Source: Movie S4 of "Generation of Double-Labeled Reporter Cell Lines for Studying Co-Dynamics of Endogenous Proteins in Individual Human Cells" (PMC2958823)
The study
The authors tag two proteins of the thioredoxin antioxidant system at their native genes in H1299 human non-small cell lung carcinoma cells: thioredoxin 1 with CFP and thioredoxin reductase 1 with YFP. The cells also carry mCherry-tagged proteins used to find cell and nuclear outlines. They follow living cells before and after adding camptothecin (CPT, 10 µM), a drug used to evoke oxidative stress.

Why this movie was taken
Each time point was recorded as phase contrast plus red, yellow and cyan fluorescence; this is the transmitted-light (phase-contrast) channel only, so no fluorescent marker is visible. Single panel, 20× objective, cells on fibronectin-coated glass with temperature, CO2 and humidity control. One frame per 20 min for 38 h. The printed clock (hours:minutes) runs from -02:00 to 36:00; the medium is replaced with drug-containing medium at 00:00. No scale bar is shown.

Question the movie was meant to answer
What do the cells look like and how do they behave before and after the drug is added?

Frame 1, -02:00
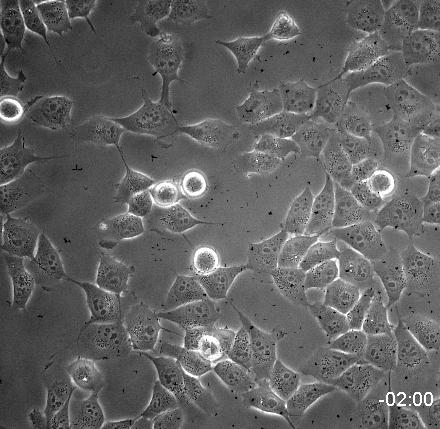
These H1299 lung carcinoma cells form an untreated, subconfluent culture, two hours before camptothecin arrives. The cells grip the fibronectin through integrin adhesions while actin pushes out their edges. Most are flat and well spread: crowded cells fit together as polygons, and cells bordering open glass are spindly or drawn into long, thin processes, the shape expected of motile cells with room to move. Many nuclei show dark nucleoli, where ribosomes are made, and dense granules, probably vesicles, lipid droplets and mitochondria, fill the cytoplasm around them.

A handful of cells have rounded into bright-rimmed spheres, because thicker cells refract more light. Those with smooth outlines are probably in mitosis, when cells loosen their adhesions and stiffen their cortex, so the population appears to be cycling. One still frame cannot exclude poorly attached or dying cells; division into two spreading daughters would settle it.

Camptothecin traps topoisomerase I on nicked DNA, and replication forks that run into these complexes turn them into double-strand breaks. H1299 is known to lack p53, so any arrest or death must largely use other routes. The drug is also used here to provoke oxidative stress, which thioredoxin, recharged by thioredoxin reductase using NADPH, normally counters. Neither protein is visible in this channel; shape, division and survival are the readouts.

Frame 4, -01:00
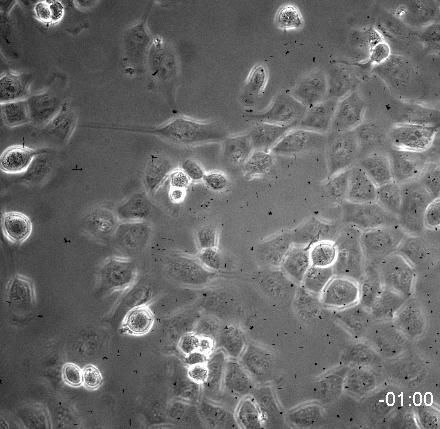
The untreated culture is cycling actively, and the test set earlier is now met: several smooth spheres were mitotic cells. At least seven cells have divided within this hour. The isolated sphere in the centre split into two daughters within 20 minutes, and these had begun to flatten 20 minutes later. The two neighbouring spheres divided one after the other, leaving a cluster of four cells, two still round and two already settling.

Anaphase and the actomyosin ring probably completed each split between frames, after which daughters rebuild integrin adhesions and push out actin-rich edges. Other cells have since rounded up, and one previously half-rounded cell near the lower left is now a fresh pair, so entry into mitosis is staggered, as expected without synchronisation. This is the baseline for camptothecin, which in other work is most damaging to cells replicating DNA. The nucleoli and granules look faint because focus has drifted, so their fading is not evidence of cell change.

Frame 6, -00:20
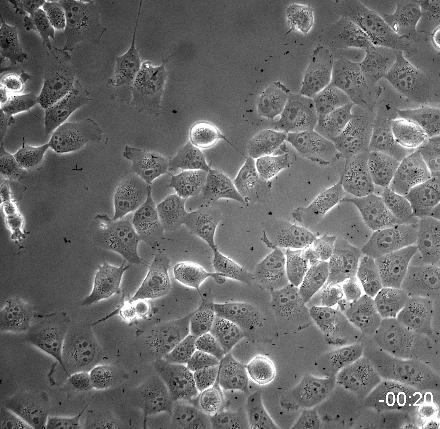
The untreated cells keep dividing just before the drug, and their daughters reattach quickly. At least six more cells split in these 40 minutes. The isolated sphere at the left margin had become two round daughters 20 minutes later; 20 minutes after that they were elongated and ragged-edged, as if starting to grip the fibronectin again. The half-rounded polygonal cell in the dense sheet rounded further and then divided, so it had been entering mitosis. The earlier cluster of four has flattened into polygons against its neighbours, so packing is partly built by division in place.

The spindly cell with the long process shows the reverse: it pulled the process in and rounded up, keeping one thin tail. Adhesion disassembly and cortical actomyosin tension would explain this, probably as mitotic entry, though only division would prove it. Nucleoli and granules are crisp again, confirming that their fading was focus drift. With no widespread blebbing or detachment, the culture looks healthy going into camptothecin.

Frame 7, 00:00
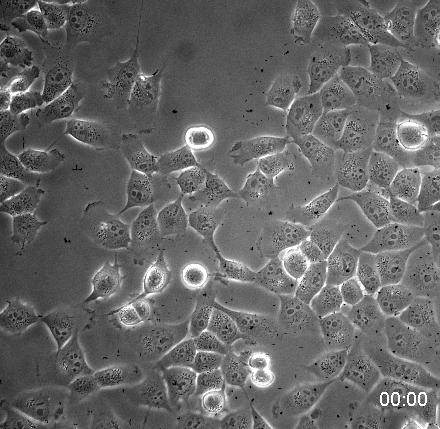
At the moment of drug exchange, the population is still moving through mitosis at its untreated pace. The lower sphere has split into two round daughters, and the formerly spindly cell has lost its tail and closed into a smooth sphere. The teardrop cell below it and a cell in the dense sheet on the right have rounded further too, presumably because adhesions are released and cortical actomyosin tension rises before division. Near the recent bright pair, another cell is drawing in around retained processes.

Exit from mitosis continues as well: the ragged daughters at the left margin are now flat, confirming that they were respreading. Beside the central gap, one cell has pushed a thin, ruffle-edged lamella over open glass, probably by Arp2/3-driven actin growth.

None of this can be credited to camptothecin yet. Cells already in mitosis have finished replicating, so fork damage should bear mainly on S-phase cells, and any shape change would probably come later.

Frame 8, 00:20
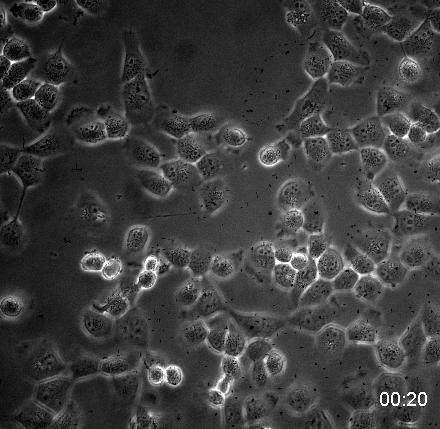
Right after the exchange into camptothecin, the cells have pulled in and regrouped. The dense sheet on the right has loosened, with wider gaps. Many flat polygons are now compact ovals with brighter rims, and several edge cells have lost their thin lamellae and processes. Landmarks such as the cell with bright inclusions and the long cell below centre suggest that this is the same field.

Loss of focal adhesions under actomyosin tension would explain the retraction, probably provoked by fluid shear, cooling or fresh medium. So my expectation that shape change would come later needs adjusting, but fork damage is an unlikely cause this soon. Without a mock exchange, a direct drug effect cannot be excluded. Cells also moved much further than in earlier intervals, so the exchange may have taken longer than the clock implies, and most individuals cannot be traced.

Touching pairs of round cells are probably new daughters, suggesting division continues. Widespread blebbing or fragmentation is not evident; respreading would favour a handling response.

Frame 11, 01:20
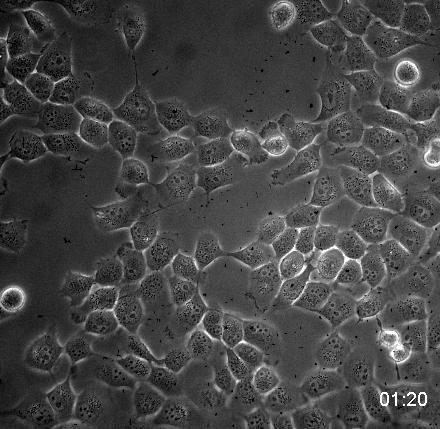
The cells have recovered their spread shape, which favours the handling explanation for the earlier retraction and argues against lasting early drug damage. Compact ovals flattened mostly by 01:00, and neighbours have closed gaps into polygons again, presumably by renewing integrin adhesions and extending actin-driven edges. The touching round pairs in the lower left half became ragged, then flat, supporting their reading as new daughters able to finish mitotic exit in camptothecin.

Mitosis also continues. A cell toward the lower right rounded with a tail, became a smooth sphere, then split into two daughters still tethered by thin processes. It probably finished replication before exposure, so it escaped fork collisions. A granular cell at the upper edge has newly rounded.

The spheres at the left margin and upper right have stayed round throughout without splitting; mitotic delay is possible, but an hour is too short to judge. Widespread death is not evident, although DNA damage and oxidative stress could already be building unseen.

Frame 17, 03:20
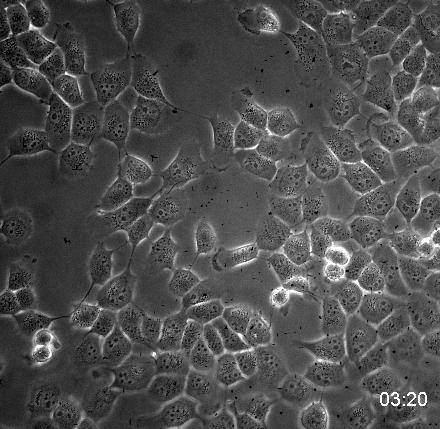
Three hours into camptothecin, these cells are still entering and completing mitosis, so no general block has appeared. The left-margin and upper-right spheres both divided by 01:40 and their daughters flattened, which removes my suspicion of mitotic delay. At least four more cells divided by 03:20. The lower-left cell went from half-rounded at 02:00 to a sphere at 02:20, then two daughters at 03:20, and a large sheet cell rounded more gradually before splitting. These cells were probably already in G2 at drug addition, past the replication forks the drug damages. Checkpoint kinases such as Chk1 can hold damaged cells in G2 without p53, so mitotic entry should dwindle later if S-phase cells are arrested.

The granular cell at the upper edge has stayed thick and bright-rimmed for two hours without splitting. It has elongated and by 03:20 pushes a ruffled lamella from one side, so its rounding was probably not mitotic. Motility also persists: near the centre, a spindly cell lost its bridge to the sheet, and another now advances behind a ruffled edge, presumably actin-driven. Widespread death is still not evident.

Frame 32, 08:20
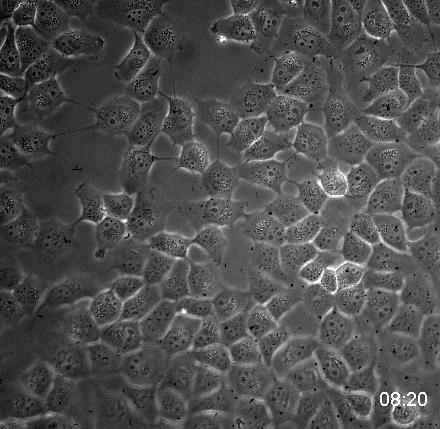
Camptothecin now appears to be holding the population out of mitosis, as predicted, after a last few divisions. The bright daughter pairs seen at 03:20 had largely flattened by 04:20 and became polygons among their neighbours. The spiky, half-rounded cell at the lower edge became a sphere by 04:00, split by 04:20, and its daughters were flattening at 05:00, so a cell that rounded more than three hours into the drug could still finish mitosis. After that few mitotic-looking spheres and no bright new pairs stand out, whereas untreated cells gave at least six divisions in 40 minutes. In the paired nuclear-marker recording, nuclear number climbs until about 04:00 and then stays nearly level. The cells probably remain in S or G2 because fork breaks activate ATR–Chk1 and ATM–Chk2, restraining CDK1 without p53. Crowding could contribute, but open glass remains.

Two cells thickened without splitting: one in the right-hand sheet by 06:00, and one at the lower right that was round by 07:00 and is still thick. Delayed mitosis or stress-related retraction are both possible. The granular cell at the upper edge has respread undivided.

Adhesion and motility continue: edge cells flatten and move into the central gap, narrowing it with little new division. This presumably needs working actin and integrin adhesions. Nucleoli stay visible and widespread death is absent, so the response so far looks like arrest.

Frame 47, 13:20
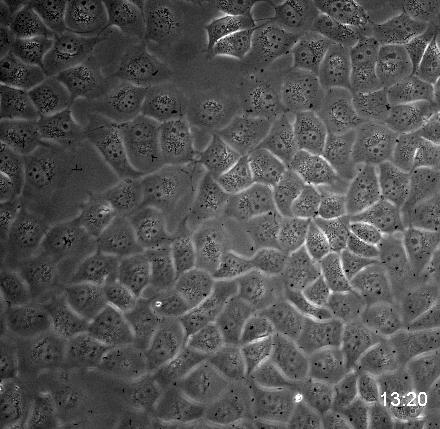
The cells remain held out of mitosis while continuing to crawl and spread, so camptothecin appears to be stopping division well before it stops adhesion or actin-driven movement. No clear mitotic sphere or fresh daughter pair appears over these five hours, consistent with a sustained S/G2 checkpoint, though brief divisions could be missed. The thick, bright cell in the right-hand sheet gradually flattened into a polygon by about 12:40 without splitting, so temporary retraction now fits better than delayed mitosis. The rounded cell at the lower right likewise became angular by 11:40 with no daughters visible.

The compact cluster in the right-hand sheet also loosened as its cells elongated and slid between neighbours. Edge cells lost most long tethers and pushed broad, thin lamellae into the upper and left gaps, presumably through Arp2/3-driven actin growth and new integrin adhesions. In the paired nuclear-marker recording, the number of nuclei changes by less than a tenth while the typical nuclear outline widens by nearly a tenth, so the greater coverage comes mainly from larger, flatter cells rather than from many arrivals. Continued growth during arrest probably contributes, although flattening alone also widens nuclei. Nucleoli remain distinct, and widespread blebbing or detachment is absent; oxidative stress may nevertheless be rising unseen.

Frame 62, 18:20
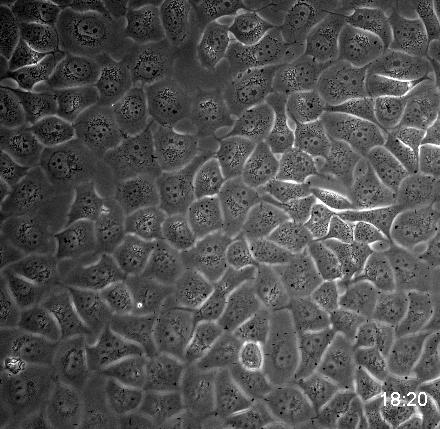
The cells are still held out of mitosis, but this arrested sheet is becoming less uniform, with local contraction beside continued spreading. No clear daughter pair appears. Spreading cells have filled most of the left gap and narrowed the upper one. On the right, meanwhile, some cells are drawn into thin, bright-edged strips between broader neighbours, presumably because actomyosin pulls unevenly through shared contacts. Borders throughout the field sharpen around 15:00 and soften again by 17:40 as focus drifts, so only the strips count as evidence of contraction. Several cells also push out smooth, granule-free lobes. One swelled by 16:00 and had shrunk by 17:20, so these are probably transient actin-driven or pressure-driven protrusions.

In the lower sheet, one cell retracted into a narrow wedge by 16:00, shortened, and is now a bright-rimmed oval. Taking about three hours, this is slower than the mitotic rounding seen earlier, so stress-related detachment or early death seems likelier, though delayed mitosis remains possible. A crumpled, refractile body at the lower left is probably a dead cell. It was absent at 15:00 and sits at the margin by 15:20, so it may have drifted in from outside the view. Widespread death is still absent.

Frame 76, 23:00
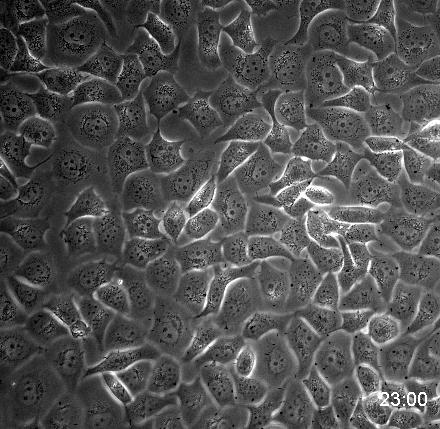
The arrested cells are now contracting more widely while still not dividing. No clear daughter pair appears. Around the centre, a polygonal cell narrowed into a bright-rimmed spindle by 20:00, and its neighbours had thickened by 23:00; on the right, a long, thin cell shortened into an oval. Actomyosin tension outpacing adhesion would explain this, probably as accumulated damage and oxidative stress weaken attachments, although crowding could also squeeze cells. Other cells stay broad and flat with distinct nucleoli, and smooth lamellae still reach into the remaining gaps, so responses are diverging.

The bright-rimmed oval in the lower sheet has stayed intact for nearly five hours without splitting or fragmenting. That makes ordinary mitosis unlikely and favours prolonged retraction over rapid death. Another cell toward the lower right rounded between 21:20 and 22:20, and late mitotic entry remains possible there. The crumpled, probably dead body moved across the lower-left sheet, presumably loosely attached and carried by moving neighbours. Mass death is not evident.

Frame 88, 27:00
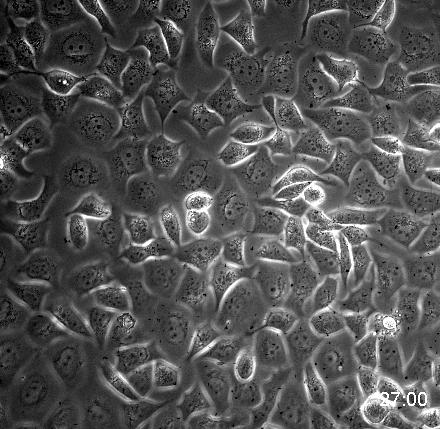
Death has begun in individual arrested cells, and it ends fast after a long prelude. The lower-right cell I left open as possible late mitosis stayed rounded until 25:00, became a knobbly, refractile mass by 25:40, and shrank to a bright body among debris by 26:20. That rules out a successful division there. The abrupt blebbing and condensation suggest apoptosis: mitochondrial permeabilisation, then caspases activating ROCK-driven cortical contraction, without needing p53. Death from a failed mitosis is also possible. Granular, bright material at the left margin since 24:20 may be another dying cell.

The bright central pair is not a pair of new daughters: two existing neighbours, a spindle and a polygon, rounded side by side by 25:40. The oval in the right-hand cluster also closed into a sphere, and more cells on the left thickened, so detachment is spreading. Yet the lower-sheet oval remains intact after almost nine hours, and many cells stay flat with clear nucleoli. Cells probably differ in damage load or antioxidant capacity, which this channel cannot show.

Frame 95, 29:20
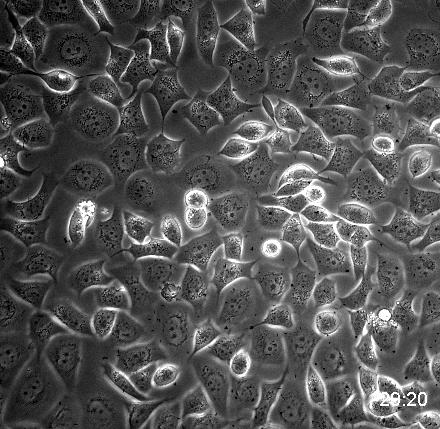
The arrested cells are now detaching faster and another has died, while many neighbours stay flat with distinct nucleoli. In the left-hand pair, the upper cell kept an intact outline until 28:40, broke into a bright, knobbly mass by 29:00, and was condensed against its partner by 29:20, with a small fragment nearby. This abrupt switch again suggests apoptosis, probably caspase-driven blebbing, although phase contrast cannot identify the pathway.

Several attached cells also rounded, including a polygon in the lower sheet by 28:00 and two cells on the right by 28:40. A flat cell just right of centre became an oval by 28:00 and a smooth sphere by 28:40. That speed fits mitotic entry, perhaps a slip past the G2 checkpoint, but it has not divided; pre-apoptotic detachment fits too.

Rounding alone still does not fix the time of death: the central pair and the lower-sheet oval remain intact. The crumpled body drifted on across living cells, confirming its loose attachment.

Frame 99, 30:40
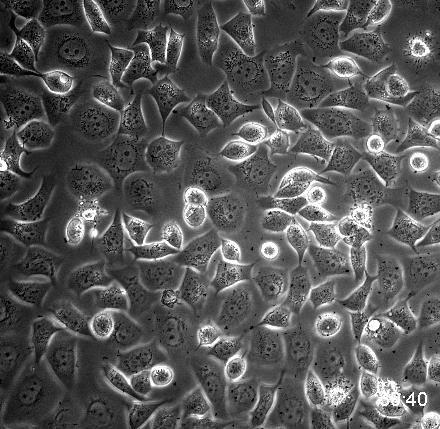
The arrested cells are now dying at a faster rate: at least four switch to violent blebbing in 80 minutes. A flat cell near the upper right, still attached at 29:40, was a knobbly mass by 30:00 and has condensed inside a halo of short spikes, probably retraction fibres and blebs. A flat cell at the lower right also blebbed by 30:00. This corrects my claim that death follows a long prelude: some cells skip visible rounding. Others round first, like the oval in the right-hand cluster, which thickened by 30:20 and blebbed by 30:40.

Abrupt onset at scattered times fits an apoptotic threshold, with mitochondrial permeabilisation and then caspase-driven contraction, crossed when each cell's damage outruns its defences. In the left-hand pair, the dead cell has broken into separate bodies while its partner stays intact, so death does not simply spread by contact.

The sphere right of centre has stayed undivided for two hours, making ordinary mitosis unlikely; mitotic arrest or pre-apoptotic detachment remains possible. Many flat cells still show nucleoli.

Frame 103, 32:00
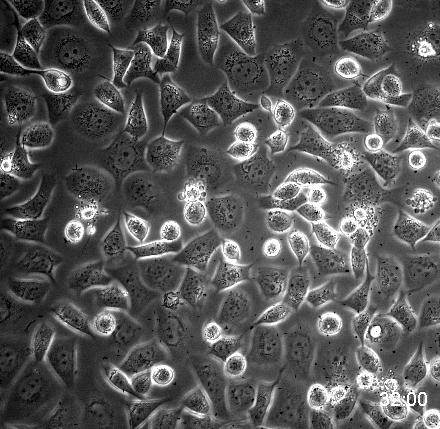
The arrested cells keep dying one by one, at roughly the pace of the previous interval, while more of their neighbours detach. At least three cells newly bleb. A flat polygon right of centre was still attached at 30:40, blebbed by 31:00, drew into a knobbly ball by 31:20 and then sat in a halo of small bodies. A second flat cell near the right margin held its shape until 31:40 and was a blebbing mass by 32:00, confirming that prior rounding is not required. In the vertical pair left of centre, only the already rounded upper cell blebbed.

The oval that blebbed earlier in the right-hand cluster has now scattered vesicles around smooth remnants. This fits apoptotic fragmentation, probably driven by caspase-activated ROCK, though secondary membrane rupture is possible.

Other cells, including the spindle near the upper right, only rounded further, without splitting. The sphere right of centre remains intact after over three hours, so rounding still predicts death poorly. Many flat cells retain nucleoli.

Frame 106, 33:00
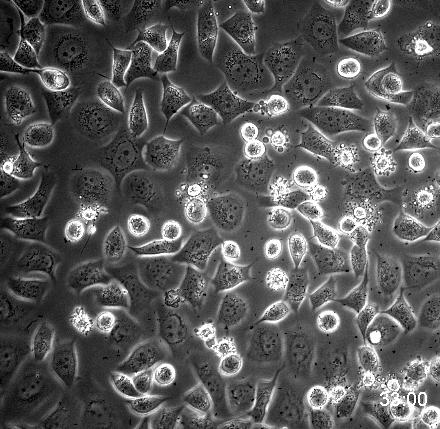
The arrested cells are now dying faster: at least eight start blebbing within an hour, against three or more in the previous 80 minutes. In the right-hand cluster, the small sphere blebbed by 32:20, while the oval on its left rounded by 32:20 and blebbed by 33:00. The crescent-shaped cell above them stayed attached until 32:20, then pulled into a smooth sphere by 33:00 without blebbing. In the paired nuclear-marker recording its signal spread from the nucleus to the whole cell as it rounded, just as in the untreated mitotic spheres, so this cell has probably slipped into mitosis; a ruptured nuclear envelope is the alternative. Elsewhere, attached cells erupted directly, including an elongated lower-left cell by 32:20 and a polygon right of centre by 33:00.

More cells are probably reaching the caspase threshold together as damage accumulates, though antioxidant failure is untested here. Some deaths fall close together, such as two touching cells in the lower centre, but their rounded neighbour remains intact. Shared ancestry, local stress or chance could explain this.

The newly rounded upper-central pair comes from existing neighbours, not division. Many flat cells keep distinct nucleoli, so sensitivity still varies widely.

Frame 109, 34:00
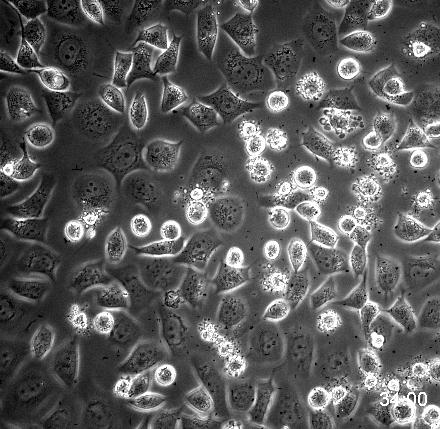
The arrested cells keep dying at about the previous hour's rate, and at least eight more begin blebbing. Half of these were still flat: the broad cell beneath the newly rounded upper-central pair erupted by 33:40 and was a knobbly ball by 34:00, as was a spread cell near the upper right. An elongated cell beside that one held its outline until 33:40, then swelled into large blebs. Flat shape and clear nucleoli therefore do not mark lasting resistance, as I had implied.

Another flat cell retracted by 33:40 before blebbing, so contraction can briefly precede membrane failure. This fits caspase-activated ROCK squeezing a cortex that detaches from the membrane, probably after mitochondrial permeabilisation.

The rounded neighbour I noted in the lower centre has now blebbed too, as did a separate sphere toward the lower right. Deaths cluster on the right while most left-hand cells stay attached; shared ancestry or local stress could contribute. Several smooth spheres remain intact, and none visibly divides.

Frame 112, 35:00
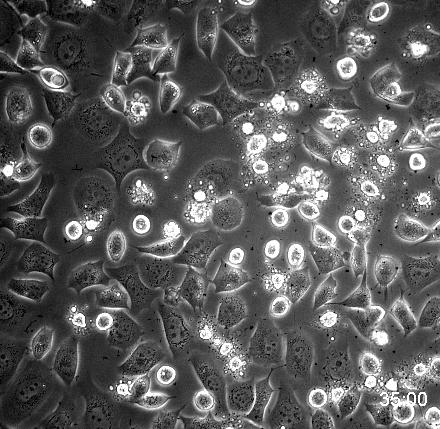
Death is continuing in the arrested cells and now reaches further left: at least seven more begin blebbing, most of them between 34:40 and 35:00. This weakens the right-sided clustering I described. A flat cell left of centre blebbed by 34:20 and contracted into a knobbly mass by 34:40, while an oval above it kept its smooth outline until 34:40 and erupted by 35:00. The lower cell of the vertical pair followed its partner only after about three hours, so each cell probably crosses its caspase threshold separately.

The large sphere right of centre, the former crescent-shaped cell, blebbed by 35:00 without dividing. The nuclear marker had filled its whole outline since 33:00, so it probably died in a mitosis stalled for about two hours, although early breakdown of the nucleus cannot be excluded. Among cells already dead, the right-of-centre cluster has changed from dense blebs to compact remnants among scattered vesicles, consistent with apoptotic fragmentation; secondary membrane rupture is possible.

Detachment continues too: a lower-central polygon became a sphere by 34:40. Many flat cells still survive, mostly on the left.

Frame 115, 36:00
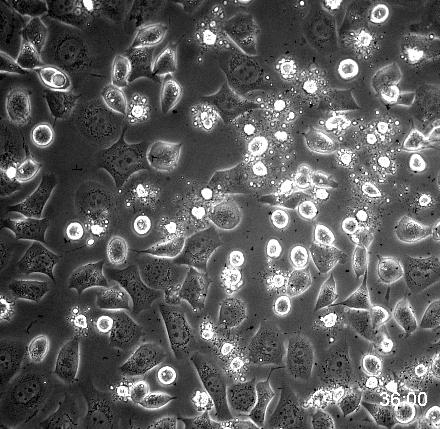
The arrested cells are still dying at about the previous rate as the record ends. At least seven more begin blebbing, five of them by 35:20. A very flat cell in the upper centre erupted directly, while its neighbour stays spread with clear nucleoli; an elongated cell above and a polygon to the left erupted too. Rounded cells follow, including a sphere at the lower edge, and a left-margin cell blebs by 36:00, so death continues to spread leftward.

Beside the flat, disc-shaped cell near the centre, a dying cell went from dense blebs to a compact body among scattered vesicles in about 40 minutes, so execution is fast once triggered, probably by caspases. Right of centre, one knobbly mass became smooth, pale-centred bodies, perhaps swelling after membrane rupture.

No daughter pair appears. Over 36 hours camptothecin has probably halted cycling first and killed cells later, at individual times; many flat cells survive. Whether thioredoxin sets that timing cannot be judged here.

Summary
H1299 cells grip fibronectin through adhesions, spread by actin-driven edges, and round up to divide. Before camptothecin (-02:00 to 00:00) they divided often, with at least six divisions in 40 minutes, and daughters flattened within about an hour. Medium exchange was followed by brief retraction at 00:20, with recovery by 01:20. Division continued to about 04:20, probably in cells already past replication. From about 05:00 clear mitoses nearly vanished, as expected if topoisomerase I–linked fork breaks activate ATR–Chk1 and ATM–Chk2, which can restrain CDK1 without p53 (H1299 lacks it, PMC3569410). The paired nuclear-marker recording agrees: nuclear number climbs until about 04:00, then changes by only about a tenth. The cells kept crawling and spreading, closing most gaps by 18:20. Contraction and rounding then spread unevenly. The first clear blebbing death came at about 25:40; deaths became more frequent from 30:00, reaching at least eight new ones per hour by 33:00. Blebbing, condensation and scattered vesicles suggest apoptosis, probably caspase-driven, though some remnants may reflect membrane rupture. At 36:00 many flat cells with clear nucleoli survived.

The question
The movie answers the question clearly for shape and behaviour, and only partly for cause. Before the drug, cells are spread, motile and dividing (-02:00 to 00:00). Afterwards they still divide at first (the last clear new pair at 04:20), then form a flat, nearly non-dividing sheet (18:20), and finally detach and die one by one (32:00, 36:00). Without an untreated or mock-exchange control, crowding, medium ageing and imaging stress cannot be excluded. Cells shifted so much at 00:20 that most cannot be traced across drug addition. Oxidative stress, DNA damage, and thioredoxin or its reductase are invisible here, so the movie cannot link them to fate.

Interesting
Cells die at very different times; touching partners could differ by about three hours (vertical pair, 32:00 to 35:00). Damage load, cell-cycle phase or antioxidant capacity could set each threshold. Earlier work on camptothecin found proteins that rise in some cells and fall in others in step with survival or death (PMC5341406). The spread is certain, the cause here a guess. Track lineages with the thioredoxin reporters, a cell-cycle reporter and a caspase sensor, then perturb thioredoxin reductase.

Rounding poorly predicts death: some spheres persist for hours, while flat cells erupt directly. Rounding may have two causes. In one late sphere the nuclear marker filled the whole cell from 33:00, as in untreated mitosis, and it blebbed undivided by 35:00; in several others, such as the lower-sheet oval, the marker stayed confined to a smaller nucleus. So some cells probably stall in mitosis while others simply detach. I am fairly confident of the pattern, less so of the mechanism. Image histone and adhesion markers with a caspase sensor, with and without caspase or ROCK inhibitors.

Some survivors are very broad and flat with prominent nucleoli (36:00). Typical nuclear area grew by about a quarter between 03:20 and 18:20 while nuclear number hardly changed, so cells may keep growing during arrest or be becoming senescent; my confidence is low, since spreading alone flattens and widens nuclei. Measure volume, DNA content and senescence markers, then wash out the drug to test regrowth.

